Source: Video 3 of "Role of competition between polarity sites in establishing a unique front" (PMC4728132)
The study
The authors ask how a cell of Saccharomyces cerevisiae comes to have a single front, the cortical site where polarity proteins such as Cdc42 gather and a bud grows. They use live imaging, altered polarity proteins and computer models.

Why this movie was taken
It is one of several two-colour movies comparing a polarity marker with a structure that might influence polarity sites, here actin patches (branched actin assemblies that promote endocytosis). The cells are diploid and lack Rsr1 (strain DLY11320), so polarity sites are not confined by the inherited bud-site landmarks. They were arrested with hydroxyurea, released and imaged at 30°C on a spinning disk confocal. Left panel: Bem1-GFP, a scaffold protein marking polarity sites and also the division site at the mother-bud neck. Right panel: the same cells with Abp1-mCherry, marking actin patches. Both are inverted maximum-intensity projections, so darker means more signal. Arrows point to Bem1 sites. The clock is h:min:s, running from 0 to 21 min 45 s, about 45 s per frame. No scale is stated.

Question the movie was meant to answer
How are actin patches distributed over time relative to Bem1 at the cell cortex?

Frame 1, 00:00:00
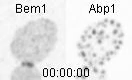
This budding yeast cell is finishing one division and has not yet chosen where its next bud will grow. Bem1 is concentrated in a bar across the neck joining it to its partner, as expected around cytokinesis. Elsewhere it is diffuse through the cytoplasm, with no clear cortical cluster, so no new front is visible yet.

From other work, Bem1 links the Cdc42 activator Cdc24 to Cdc42-GTP and effector kinases (PAKs), so active Cdc42 promotes more activation nearby. This positive feedback can build a polarity site, and competition between sites normally leaves one winner. Without Rsr1, inherited landmarks cannot dictate its position.

Abp1 marks branched, Arp2/3-nucleated actin that helps drive endocytic membrane inward. Such patches typically keep Abp1 for only some 10-20 s, so at 45 s intervals most patches in each frame should be new, and the movie samples where endocytosis is occurring rather than tracking individual patches. Here they are scattered over the whole cell body, with a few near the neck, indicating widespread, unpolarized endocytosis.

The experiment asks whether patches gather around Bem1 sites as they form, and when. Endocytosis there could retrieve polarity proteins and weaken a site, or recycle and confine them; distribution alone cannot distinguish these effects.

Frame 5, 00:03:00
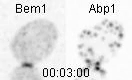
The cell is shifting endocytosis toward the division site while its cortex remains without a front. Abp1 patches, few near the neck at the start, are present there in every later frame and include the strongest pair in the cell by 3:00. Because patches should turn over between frames, their repeated presence suggests sustained local assembly rather than one long-lived structure. Many others still form across the cell body, so the polarization is only partial.

Bem1 at the neck dips, then recovers into a denser, more continuous bar over the last two frames. Both changes fit late cytokinesis. In other work, actin patches gather at the neck at this stage, and endocytosis there removes the septum-building enzyme Chs2; a similar role is probable here, but the cargo is unseen.

Faint Bem1 specks elsewhere do not persist, so none is yet a convincing polarity site. The patch gathering therefore concerns division, and does not yet test how endocytosis relates to a new front.

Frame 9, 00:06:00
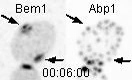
The cell has now begun to polarize, and it has started two candidate fronts at once. Bem1 was still diffuse away from the neck at 5:15, apart from faint mottling near the distal site. By 6:00 it forms a cluster of several foci at the far end and a compact patch on the cortex beside the neck, separate from the division bar. The two sites hold similar amounts of Bem1. Appearance within about 45 s suits positive feedback, and two near-equal sites suggest that competition has not yet chosen a winner. The cytoplasm is no paler than at 4:30, so no clear drain on the shared pool shows yet.

Endocytosis has not followed yet. Strong Abp1 patches still flank the neck in every frame. Bem1 there roughly doubles by 4:30 and then eases slightly, so division continues to draw actin. The distal site has one moderate patch and the neck-side site only faint ones, comparable with the cortex elsewhere. Bem1 clustering here therefore precedes any obvious patch gathering, which argues against concentrated patches being needed to start a site, though brief patches could be missed between frames.

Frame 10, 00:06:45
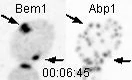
The cell is strengthening one candidate front while the other stalls. At the distal site, the separate Bem1 foci have condensed into one dense patch holding about twice the Bem1 of 6:00. The neck-side site has become smaller and more intense, but its total Bem1 has hardly changed, so it is compacting rather than growing. Condensing at both sites fits positive feedback, with nearby foci merging or outcompeted locally; 45 s sampling cannot separate these. The unequal gain is probably early competition, with the distal site now drawing most of the Bem1 that leaves the cytoplasm.

Endocytosis shows no clear response at the stronger site, where Abp1 is still at the body average. Around the neck-side site it has risen from about average to about twice average, through a few moderate patches. Equal areas of this cell reach that level about 2% of the time before any gathering, and the busy neck is close by, so the rise is suggestive only. The distal site's Bem1 has in any case intensified ahead of actin focusing. Patches at the neck are weaker than at 6:00 although its Bem1 bar persists; one frame cannot show whether division is releasing actin or this is ordinary patch turnover.

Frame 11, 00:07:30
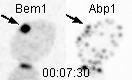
The cell has resolved its two fronts into one: the neck-side Bem1 cluster, still intense at 6:45, is gone by 7:30, while the distal site has become a rounder, equally dense patch. The cytoplasm has paled by roughly 15% since before the sites formed. Loss of one site as the other holds the larger share fits competition for a shared cytoplasmic pool, in which the larger site recruits Bem1 complexes faster and starves its rival as proteins exchange.

Endocytosis is not cleared as a contributor to the loss. Abp1 density around the losing site was higher than at the winner just before Bem1 disappeared, and stays somewhat raised now that it is gone. No conspicuous burst appears, the nearby neck complicates the comparison, and patches could also have been drawn there by the site itself. At the winner, two stronger patches now lie at the edge, possibly the start of actin gathering, but comparable ones form elsewhere.

On this cell's side of the neck, Abp1 has thinned further, while strong patches remain on the partner's side, so division still draws endocytosis unequally across the two cells.

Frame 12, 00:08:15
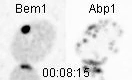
The cell is now focusing endocytosis on its chosen front, about two minutes after Bem1 first clustered there. Abp1 marks an elongated assembly, probably several merged patches, and smaller patches that lie over and partly encircle the distal Bem1 site, where its density is now more than three times that elsewhere in the cell. The middle of the cell body has largely emptied of patches, though some persist on the far flank. This redistribution makes it likely that the two patches at 7:30 were the start of real gathering. Known routes include Cdc42 effectors such as PAKs, which activate patch-forming type I myosins, and cable-guided secretion, whose vesicle protein Sec4 promotes patch actin assembly (PMC4985162), but this movie cannot separate them.

Bem1 remains dense, but the site has begun to contract, losing nearly a fifth of its area and some of its total signal as patches gather. Saturation means the true loss could be larger or smaller, and coincidence in one frame does not make endocytosis the cause.

Division still competes for actin: Abp1 now forms a broad band on this cell's side of the neck, with strong patches on the partner's side, while the Bem1 bar persists.

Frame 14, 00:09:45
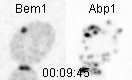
The cell's single front is losing Bem1 just as endocytosis concentrates around it. The contraction that began at 8:15 continues at 9:00, and by 9:45 the distal cluster holds only about a quarter of the Bem1 it had at 7:30, without a rival appearing. The cytoplasm darkens slightly as the front fades, as expected if Bem1 returns to the shared pool. Bem1 at the neck stays strong, so bleaching or general loss of signal is an unlikely explanation.

Abp1 patches near the front are now among the cell's strongest: a tight group lies over and beside the site at 9:00, and intense patches surround the remaining Bem1 at 9:45, about six times denser than elsewhere. The order would suit endocytic removal or dilution by delivered membrane, but also actin-independent negative feedback: in other work, the PAK Cla4 phosphorylates Cdc24 and blocks its stimulation by Bem1 (PMC5386590). Timing alone cannot choose between these.

On this cell's side of the neck, the Abp1 band has broken into fewer, weaker patches, so division may be releasing actin.

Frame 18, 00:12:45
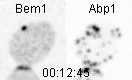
The front has rebuilt itself and is now weakening again, so Bem1 is fluctuating rather than being steadily lost. The distal cluster recovers strongly by 10:30, peaks at 11:15 at roughly 70% of its 7:30 level, then contracts through 12:00 to a small, still dense spot at 12:45. The peaks are nearly four minutes apart and the two low points three, which suits positive feedback paired with delayed negative feedback, such as the PAK-Cdc24 route.

Endocytosis stays focused on the front throughout. Abp1 patches form an arc around and partly over the Bem1 site as it grows, a tight ring-like group by 12:00, then a strong pair beside it with weaker neighbours. Since Bem1 recovered amid these patches, their gathering alone does not dismantle a site. Endocytosis could even aid recovery: in fission yeast it removes the inhibitory PAK and lets Cdc42 reactivate (PMC11259211), but nothing here reports PAKs.

At the neck, Bem1 fades gradually as Abp1 patches keep forming on both sides, so my suggestion that division was releasing actin was premature.

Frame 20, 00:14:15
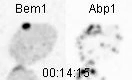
The front is rebuilding again: Bem1 grows from the small spot at 12:45 through 13:30 into a dense patch, elongated along the cortex, by 14:15. This third rise comes three minutes after the last peak but has regained only about three quarters of it, so the swings continue with a falling height. Positive feedback regains the upper hand once inhibition relaxes. No rival site appears, so even at its weakest the front kept its advantage.

Endocytosis stays tied to it as Bem1 rises. Two very strong Abp1 patches lie over and beside the site at 13:30; by 14:15 an elongated assembly lies across the Bem1 patch itself, with weaker patches on its inner side. Endocytosis is therefore occurring within the site as well as around it, which does not suggest a collar confining it at this stage, though projection hides depth.

At the neck, the Bem1 bar fades and retreats onto the partner's side, bending into an arc that lines the partner's cortex. Abp1 dwindles on this cell's side while the partner keeps strong patches, so the two cells are probably finishing separation. The front may sit on a slight bulge, but no distinct bud is visible.

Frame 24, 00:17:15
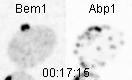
The cell is now holding its front steady and has probably begun to push out a bud there. Bem1 dips only slightly at 15:00, then stays dense through 17:15, with no trough about three minutes after the one at 12:45. The cycle has therefore damped or paused, perhaps because positive feedback now outweighs inhibition, although saturation could hide weaker swings. By 15:45 Bem1 forms a crescent that bows outward, and at 17:15 it caps a small protrusion, which fits early bud emergence.

Endocytosis remains focused around this stable front, with strong Abp1 patches changing arrangement every frame, so sustained patch assembly is compatible with a durable site.

The partner is now polarizing too. Its Bem1 at the old neck extends down its cortex to one flank at 15:00, an intense cluster stands on that flank by 15:45, and the old-neck signal is gone by 16:30. The exchange suggests the new site drew Bem1 from the old one within the same cytoplasm, though release from the division site for other reasons is possible. A strong Abp1 patch is clear at the cluster by 17:15, though the clock partly obscures earlier ones. On this cell's side of the neck, Abp1 rebounds from 15:00 before thinning at 17:15, so I called its decline too early.

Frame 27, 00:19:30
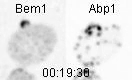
The cell is now growing a bud, confirming the emergence I called probable at 17:15. Bem1 stays at the tip of the protrusion, changing from a compact cap to an arch that advances outward by 18:45. By 19:30 the arch is paler, especially on one side, and its total Bem1 is about a fifth lower than at 18:45. Spreading over expanding membrane, dilution by delivered vesicles or renewed negative feedback could each contribute; one frame cannot tell them apart.

Endocytosis surrounds this growth zone rather than matching the cap. Abp1 forms a ring-like group at 18:00, separate patches at 18:45, and an arc mostly just behind Bem1 by 19:30, with patches at the bud's base. Such an arrangement could recycle membrane and polarity proteins escaping the tip, though the cargo is unseen. Patches persist elsewhere and near the old neck, so polarization remains incomplete.

The partner's Bem1 cluster fades at 18:00 and is gone by 18:45, although a strong Abp1 patch still marks that flank. As it goes, the partner's cytoplasm darkens and a faint Bem1 rim returns on its old-neck cortex by 19:30. These gains favour dispersal of Bem1 back into a shared pool, as in the first cell's troughs, over simple movement out of view, though the flank shifts slightly.

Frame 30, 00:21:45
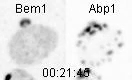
The cell keeps enlarging its bud, and the polarity cap is spreading with the growing membrane rather than collapsing. Bem1 evens out across the tip by 20:15, as the pale side of the arch regains signal, so the one-sided paleness at 19:30 was transient; it then widens into a paler arch by 21:45. The cap's total Bem1 holds within a few percent from 20:15 while its area grows and its density falls, so spreading over more surface explains the paling without a need for renewed inhibition.

Endocytosis tracks the growth zone without matching the cap. Strong Abp1 patches rearrange from separate foci at 20:15 into elongated groups, mostly behind the arch and around the bud's base, with some on adjacent mother cortex. A recycling collar remains plausible, but its cargo is unseen. Patches near the old neck rise modestly at 20:15, then weaken.

The partner regains a Bem1 cluster on the same flank, faint at 21:00 and intense by 21:45, as its old-neck rim fades again. The second such exchange supports rebuilding after dispersal, though a small movement of the flank contributes uncertainty, and the clock obscures its Abp1.

Overall, patches gathered at this cell's front after Bem1 clustered and persisted through both its fluctuations and stable growth.

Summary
This yeast cell chose one front before focusing endocytosis there, then built a bud. At 0:00, Bem1 marked the division neck and Abp1 patches were scattered, although patches soon gathered at the neck as division ended. Bem1 formed two cortical sites of similar strength by 6:00. By 6:45 the distal site had doubled its Bem1 while the neck-side site only compacted, and at 7:30 only the distal site remained, as expected if positive feedback makes sites compete for shared cytoplasmic proteins.

Abp1 patches clearly gathered around the winner by 8:15. Its Bem1 was already slipping then, fell to about a quarter (9:45), recovered to a lower peak (11:15), shrank (12:45) and rebuilt (14:15), suggesting that delayed negative feedback opposes positive feedback. The cytoplasm paled when the front was strong and darkened when it was weak. From 15:00 Bem1 held fairly steady. A small protrusion appeared by 17:15 and became a clear bud by 19:30, with Bem1 capping the tip and endocytosis mostly behind it and around its base through 21:45. Neck Bem1 retreated to the partner's side from 13:30 and was gone by 16:30. The partner formed its own cluster by 15:45, lost it as Bem1 returned to its cytoplasm and old-neck cortex, then formed one again by 21:45.

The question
Patches were not concentrated at Bem1 sites when these formed. At 6:00 both sites were near the cell's average. At 6:45 Abp1 around the losing site rose to about twice average, while the winner stayed at average. Gathering at the winner became clear at 8:15, about two minutes after clustering, reached about six times the density elsewhere, and persisted through weak (9:45, 12:45) and strong Bem1 (11:15, 14:15). Patches lay around and partly over the site, then mostly behind the bud's cap (19:30–21:45).

The movie answers the timing question clearly for the winner in this cell, but only partly overall. Projection obscures fine overlap, 45 s sampling misses most patches, and one cell cannot establish a rule. Whether endocytosis weakens or confines the front remains unanswered.

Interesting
1. *The losing site vanished (6:45–7:30) before actin focused on the winner, yet with a modest Abp1 rise around the loser.* Competition may not need concentrated endocytosis, but local patches could have helped. Confidence is low to moderate: similar rises occur by chance in about 2% of equal areas, the neck is close, and brief patches could be missed. In a companion movie, the vesicle marker Sec4 also reached a losing site before it disappeared. Test by imaging every few seconds, with and without latrunculin to depolymerize actin.

2. *Front Bem1 rose and fell with shrinking peaks, then steadied before budding.* Positive feedback may eventually outweigh inhibition. I am confident of the fluctuations, since front Bem1 in three companion-movie cells also nearly vanishes and returns, but less so of a regular cycle or true damping, given few peaks and saturation. Test with unsaturated quantification in many cells, and with Cdc24 lacking its PAK phosphorylation sites.

3. *Neck Bem1 coexisted with the winning front for about six minutes (7:30 to 13:30), staying strong when the front weakened at 9:45.* The neck may hold Bem1 by different binding: in other work, Boi1/2 held by Nba1 and Fir1 attach Bem1 there, and a Bem1 mutant (W192K) is nearly lost from the neck but only modestly reduced at the bud tip (PMC7409549). Much of this Bem1 may also belong to the partner's separate cytoplasm, where it ended up. The coexistence is clear; which explanation applies here is a guess. Image the W192K mutant during competition, compare Bem1 exchange at both places by photobleaching, and add a Cdc42-GTP reporter.

